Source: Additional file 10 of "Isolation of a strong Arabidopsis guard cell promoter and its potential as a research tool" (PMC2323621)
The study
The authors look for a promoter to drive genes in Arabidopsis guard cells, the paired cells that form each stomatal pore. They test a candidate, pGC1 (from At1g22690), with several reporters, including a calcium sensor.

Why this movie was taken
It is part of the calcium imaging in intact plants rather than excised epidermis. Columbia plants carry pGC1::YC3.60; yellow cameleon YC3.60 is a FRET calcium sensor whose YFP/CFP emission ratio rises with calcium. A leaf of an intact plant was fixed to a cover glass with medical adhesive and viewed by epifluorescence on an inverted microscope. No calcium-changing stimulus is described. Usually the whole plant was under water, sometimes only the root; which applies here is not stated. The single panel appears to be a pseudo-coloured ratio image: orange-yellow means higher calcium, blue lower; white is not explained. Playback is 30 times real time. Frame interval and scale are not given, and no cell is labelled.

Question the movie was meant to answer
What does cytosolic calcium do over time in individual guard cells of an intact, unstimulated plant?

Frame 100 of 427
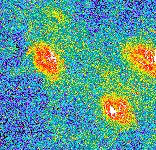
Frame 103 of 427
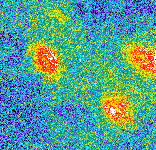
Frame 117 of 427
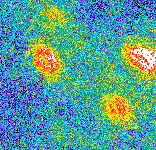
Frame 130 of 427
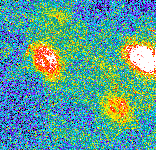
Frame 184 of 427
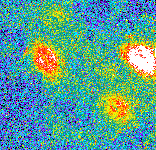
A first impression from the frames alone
One stoma switches from a discrete transient to a lasting high-calcium state without visible closure. Seen: the first transient peaks near 28-33 and clears to a low by 57-61. The second, beginning near 93, fills the pair by 130 and never returns to that low before 427; only partial dips follow. The other clear stomata do not switch. Known: spontaneous rises need abscisic acid priming to activate SLAC1 (PMC4507714). Inference: this could be a second stable calcium set point, weakened pumping, store-fed sustained entry, or early damage to a pair stressed by mounting or light. The separate dips and partial recoveries suggest that removal still works, which weakens irreversible damage as the explanation.

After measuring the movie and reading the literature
Apparent calcium plateau is mostly clipped colour scale
One leaf pore's guard cells seem to lock into constant high calcium, but the paper's own graph of this same pair shows calcium still swinging up and down above a raised floor, hidden in the movie because the colour scale tops out as white.

What cannot be tested comes first. The movie has no separate colour channels, no viability stain, no change of light dose, and no measurable pore width, because the display is saturated. The cause of the rise and the absence of closure therefore stay open.

The first reader saw one stoma at the right edge have a single transient and then switch to a lasting high-calcium state. A lasting rise is there, in both guard cells of that pair: 1 of 6 clear stomata in two movies. The pair is 4% white at frames 61-81 and 88% at 131, and never returns to its earlier low. Its cells stay raised for 320 and 328 frames to the end; in the other five stomata the longest high run is 83 frames. Background is flat and drift about 3 pixels.

The steady plateau is not there. White is the top of the display. Figure 5C of the source shows this field with an arrow on this stoma, and Figure 5D plots its two cells unclipped. I read the plot by hand and aligned it at 3 seconds per frame. After frame 130 the lower cell follows the blue trace at 0.88 and the upper cell the green trace at 0.91. Swapping the cells gives 0.52 and 0.25, and time-shifted traces reach at most 0.41 and 0.32. Half of each cell is white at a ratio of only about 2.3, while the plotted ratio swings between about 2.1 and 4.65. The 'partial dips' are the visible troughs of large oscillations, often out of step.

What survives is that troughs stay near 2.1-2.95 instead of 1.6-1.9. Closely spaced transients that do not fully recover would explain this, but that is inference. Against my reading, the lower cell's troughs show no steady decline over about 14 minutes; only the upper cell ends deeper. Against damage, the swings continue. Blue-violet excitation might feed store release, but the bottom stoma quietens under the same light, and two stomata in the second movie start high and recover.

The paper presents the event as a representative example of spontaneous transients. The nearest opened paper is the source itself; only the raised trough goes without comment in the passages read. One stoma of six does not support a second set point.

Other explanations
Missing tests come first: no separate YFP/CFP channels, viability dye, excitation change or aperture measurement exists, so none of these causes for the raised trough can be settled. (1) Imaging light driving store release: ~15%. For: 440 nm excitation; a commentary says blue light releases ER calcium. Against: the whole field is lit, yet the bottom stoma quietens and two Movie 2 stomata fall; 3% lamp transmission. (2) Second stable set point: ~8%. For: raised trough in both cells for ~14 min without a clear return. Against: large swings continue; 1 of 6 stomata. (3) Damage, mounting or water stress: ~7%. For: leaf glued and pressed; some root-only plants wilted within 10 minutes. Against: swings continue, neighbours do not follow. (4) Sensor, focus or drift artefact: ~5%. For: ratio only. Against: reversible swings that differ between the two cells, flat background. (5) Weakened pumping: not separable; falls remain fast in Fig 5D.

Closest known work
PMC2323621 (source; opened) is nearest: same cells, same event plotted; all that is left as new is a remark that the troughs stay raised. PMC13150291 (commentary on Grenzi 2026; opened): spontaneous Arabidopsis guard cell oscillations, started by apoplastic calcium and maintained by ER release, with blue light releasing ER calcium; no single-stoma trough shift described; primary paper not opened. PMC4507714 (passages opened): without ABA, spontaneous transients do not activate SLAC1; its figures were not checked. PMC9120628 (passages opened): YC3.6 peaks after ABA in peels; nuclear fluctuations before ABA. PMC2827207 could not be opened.

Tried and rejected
Focus or drift (3.4 px, flat background). Duplicated frames (none). Field-wide illumination change (bottom stoma -0.51 and left 0.16 against the edge halo). Chance match to Fig 5D (circular-shift maximum 0.41 and 0.32 against 0.88 and 0.91). Rise created wholly by clipping (Fig 5D floor is raised). My own earlier points withdrawn: 'last troughs decline' holds only for the upper cell, and 'starts above its low' clearly holds only for the lower cell (Fig 5D: blue 2.35, green 1.75). Glare: correlation of tissue with the edge cells broadly falls with distance (0.93 at 15 px, 0.52 at 75 px) but is 0.46 at 35 px, so glare is likely, not proved.

